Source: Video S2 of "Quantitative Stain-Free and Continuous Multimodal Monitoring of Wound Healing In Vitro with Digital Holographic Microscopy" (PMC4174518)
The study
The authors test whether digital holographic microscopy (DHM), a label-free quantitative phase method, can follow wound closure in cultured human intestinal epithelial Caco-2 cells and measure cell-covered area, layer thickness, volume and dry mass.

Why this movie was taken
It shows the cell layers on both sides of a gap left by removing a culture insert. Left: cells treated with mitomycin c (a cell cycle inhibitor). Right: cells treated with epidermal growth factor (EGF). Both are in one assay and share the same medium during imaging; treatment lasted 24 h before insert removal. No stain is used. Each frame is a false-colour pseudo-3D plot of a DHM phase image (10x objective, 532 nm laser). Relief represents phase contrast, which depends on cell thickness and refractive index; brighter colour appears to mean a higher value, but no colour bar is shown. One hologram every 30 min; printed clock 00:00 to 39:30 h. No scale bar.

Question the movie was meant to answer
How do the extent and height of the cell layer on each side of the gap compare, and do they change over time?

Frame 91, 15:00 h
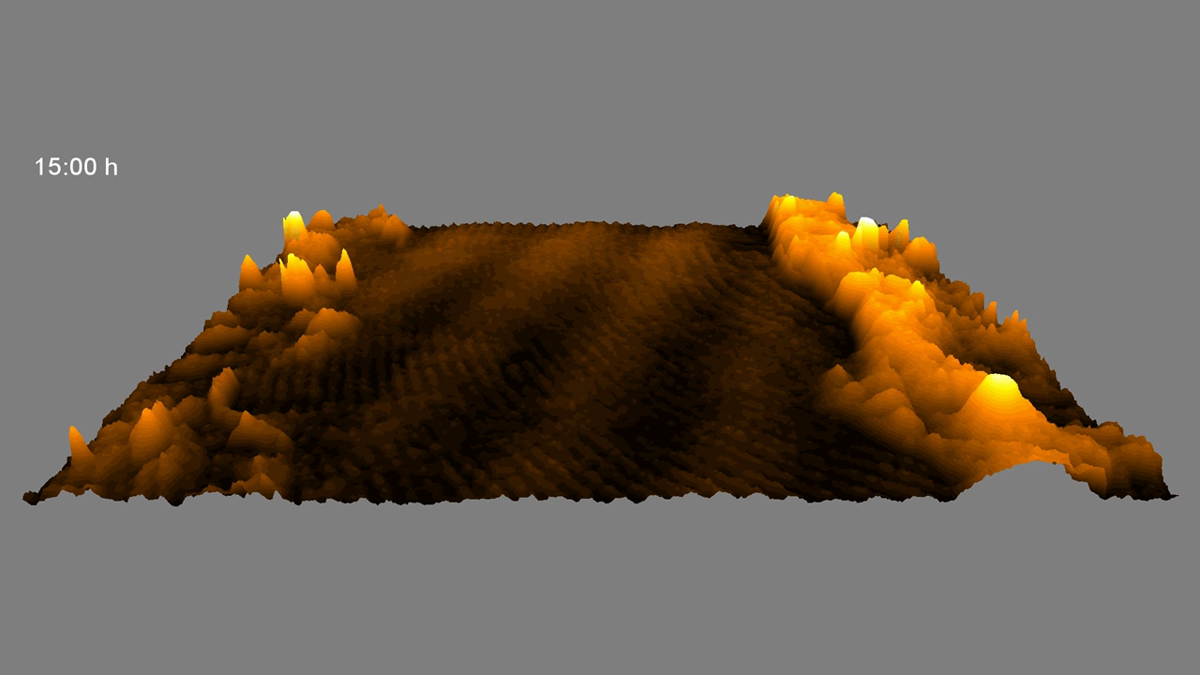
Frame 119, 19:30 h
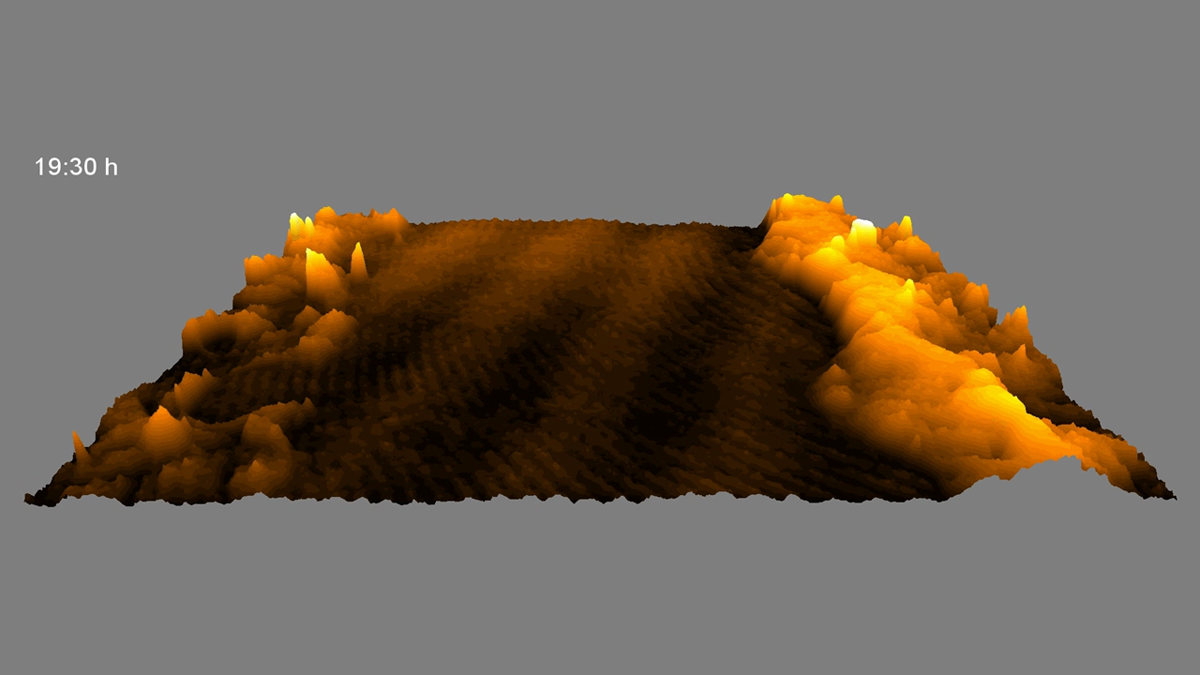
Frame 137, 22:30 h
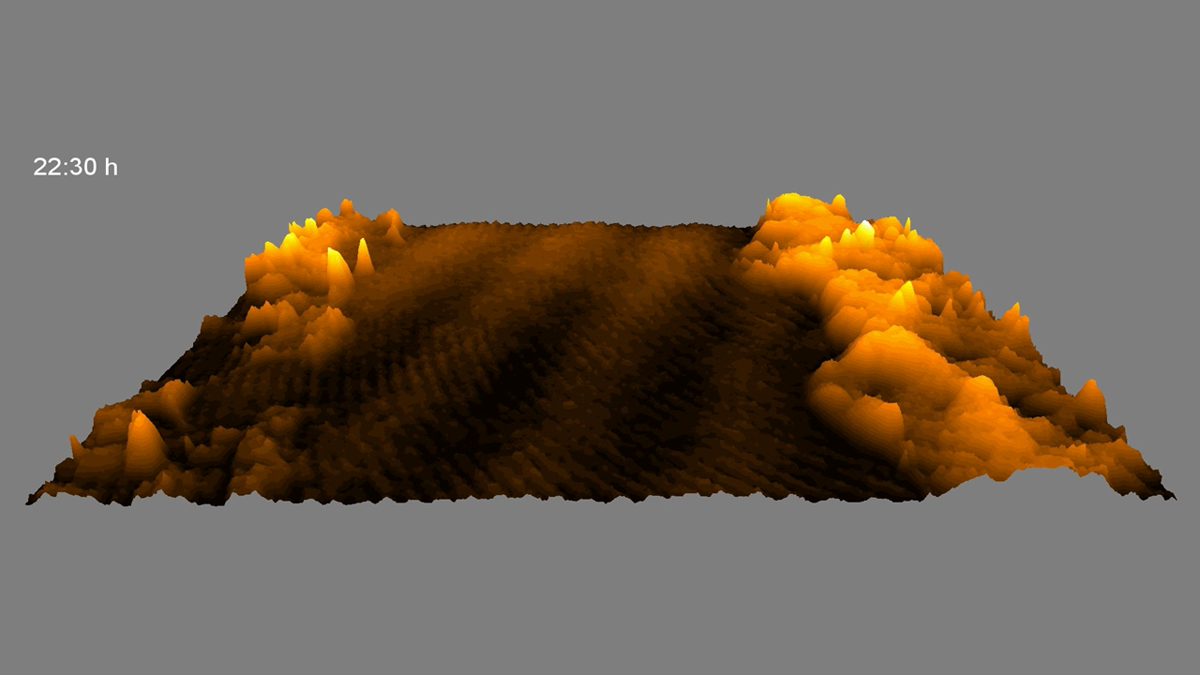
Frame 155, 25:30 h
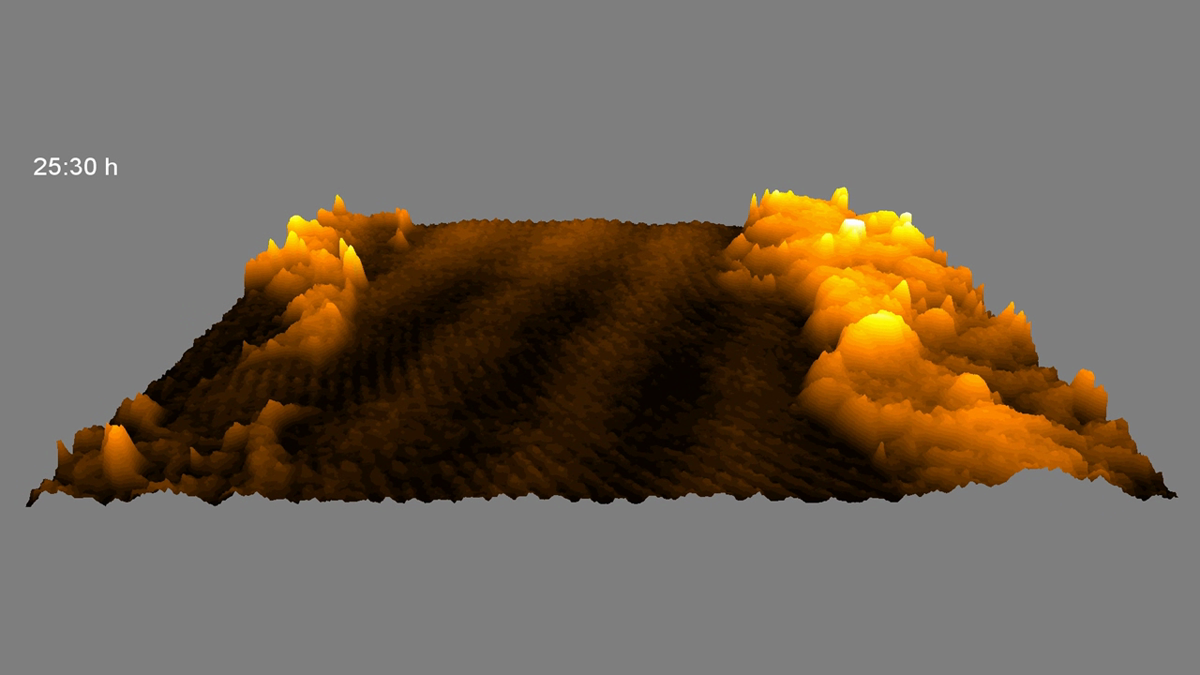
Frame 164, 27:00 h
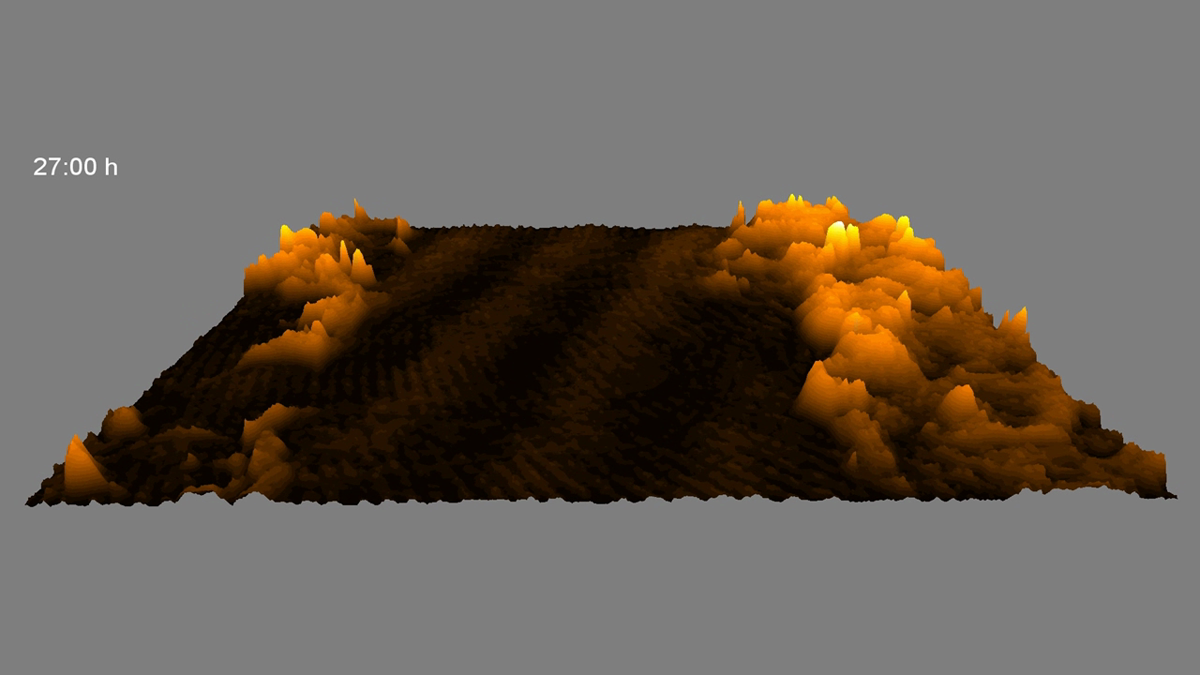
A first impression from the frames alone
The sheet breaks into separate compact bands instead of spreading, resembling tissue dewetting. Seen: a low, patchy but roughly connected layer opens a bay from about 11:00 h and a second hollow by about 19:00 h. By 25:30 h bare lanes reach the outer border, and at 31:30-39:30 h a few compact bands remain, stacked along the edge. Some bands gain height while cover between them is lost. Known: an adherent sheet can retract into clumps when cell-cell contractility outweighs traction on the substrate. Inference: blocked division alone explains missing gain, not active opening of holes with local thickening. DNA damage, low density or weak adhesion could shift the balance. Cell death or phase loss in very thin cells are alternatives.

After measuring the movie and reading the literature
Growth-blocked gut cells pull into thick clumps
In one of two filmed assays, a thin, patchy layer of drug-treated gut cells gathered into a few thick clumps with bare lanes between them while the amount of cell material in view did not fall; the cause was not tested.

The cause of this clumping is untested: there are no force, adhesion, inhibitor, death or membrane data, and the pattern appears in only one of the two movies. In Video S1 mitomycin cells crawl singly into the gap and the layer stays filled. Over three experiments the paper's mean area rate is positive, +4.6 um2/min.

In this movie, mitomycin-treated Caco-2 cells do end as a few thick bands with bare lanes between them, but not by an intact sheet tearing apart. I rectified the pseudo-3D frames to a plan view, after checking that colour and relief report the same height in 6 of 6 frames. At 1 h the cells already lie in 9-14 patches, depending on threshold; by 15 h there are 4-7, and at 38.5 h 4-8. A late rise after 20 h at the two lower thresholds allows some re-separation. The largest patch grows to 70-78% of the covered area. Curved strands span hollows at 12-19 h. The share of signal in the brightest fifth of the area, which does not depend on a linear display gain, rises from 0.59 at 20 h to 0.75.

The free edge does not retreat: its median goes from 116 to 128 um, and the paper's profiles agree. Cover is lost behind it, the outermost 36 um falling from 0.84 at 15 h to 0.18. The supposed outer border is the edge of the picture, and a tall body drifts out through it by 36 h, so some loss is cells leaving view. Net area loss from start to end vanishes at the highest threshold.

The paper already shows, at field level, that material is kept: area down by 10,926 um2, rising thickness, constant volume and 2.9 ng more dry mass. That these curves come from this assay is my inference, from Fig. 6D's matching bands and an integration of Fig. 6B. My raw signal ends at 1.15 of its start, but passes through an unexplained rise to 1.6 at 15 h that Fig. 4D lacks. This argues against death as the main cause without excluding some.

Clustering by contraction is known: smooth muscle sheets open holes and form clusters, and theory treats traction against contractility. Dewetting is here an analogy. The best reading is compaction of a sparse, drug-treated layer with exchange across the field edge. The paper plots the net outcome and pictures the bands; only the order of events is undescribed.

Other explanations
1. Migration across the field edge. For: one tall body exits at about 36 h; outer-strip cover and total left signal both rise to 15 h and then fall. Against as sole cause: cover at 80-140 um rises and net volume is held. Contributes very likely; main cause about 20%.
2. Cell death or detachment in the lanes. For: mitomycin, 0.1% serum for 24 h, HEPES medium; tall rounded spikes. Against: volume and dry mass in view do not fall. Main cause about 8%; no death label, so some death, offset by growth or entry, cannot be excluded.
3. Very thin cells lost to low phase contrast. For: area change depends on threshold; no membrane label. Against: signal shifts into taller clumps. Main cause about 5%.
4. Display rescaling or 3D occlusion. For: brightness jumps at 27-29 h, failed gain correction. Against: the concentration measure and the authors' own area and thickness curves agree. About 2%.
5. Mitomycin-specific active rupture of a tensed sheet. For: curved strands and a late rise in patch count at two of three thresholds. Against: Fig. 5 and Table S2 mean area change is +4.6 um2/min over three experiments, and Video S1 spreads. Below 10%, and an overlapping, stricter form of the dewetting idea.

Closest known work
PMC4174518 (source, opened): same assay; plots area loss with held volume and shows the bands. Left as new: only the order of events (patches, hollows behind a stationary edge, clumps).
PMC10008632 (opened, passages; nearest on behaviour): smooth muscle sheets open contractility-driven holes, retract and form clusters, modelled as fracture then active dewetting. Same: hollows, taller clusters. Differs: muscle cells in flat, denser layers on fibronectin glass, with the physics modelled.
PMC8786814 (opened, passages): active polar fluid theory in which traction versus contractility decides spreading or retraction. Differs: theory, cohesive monolayer.
PMC13469578 (opened, passages): model of spontaneous hole formation, motivated by MDCK on soft gels. Differs: confluent, soft substrate.
PMC3167843 (opened, passages): tension makes an epithelial sheet retract after denudation. Differs: within minutes, away from the wound; here the free edge stays.
Not opened: epithelial active wetting (Perez-Gonzalez 2019) and Douezan's monolayer dewetting, seen only as citations in PMC10008632. Eight searches (18, 19, 20, 22, 23, 29, 34, 37) found no other report of mitomycin-treated Caco-2 compacting into bands; that is a limited search.

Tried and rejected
Gain correction from gap fringes: rejected, because its late fall inflated heights on both sides and made the EGF layer appear not to thin, against Fig. 6B. Replaced by raw values, EGF volume scaling from Fig. 4D (read by eye, and assuming Fig. 4 is this assay) and a gain-independent share. The hump in left signal at 15 h (1.6-1.9 times start) is not in Fig. 4D; entry through the field edge or a rendering error could cause it, and it is unresolved. Automated area from S1 contours failed. The back 30% of the view was excluded because tall peaks smear and hide ground. Breaking of an intact sheet was rejected because the layer is already in pieces at 1 h, though counts after 20 h allow some re-separation.

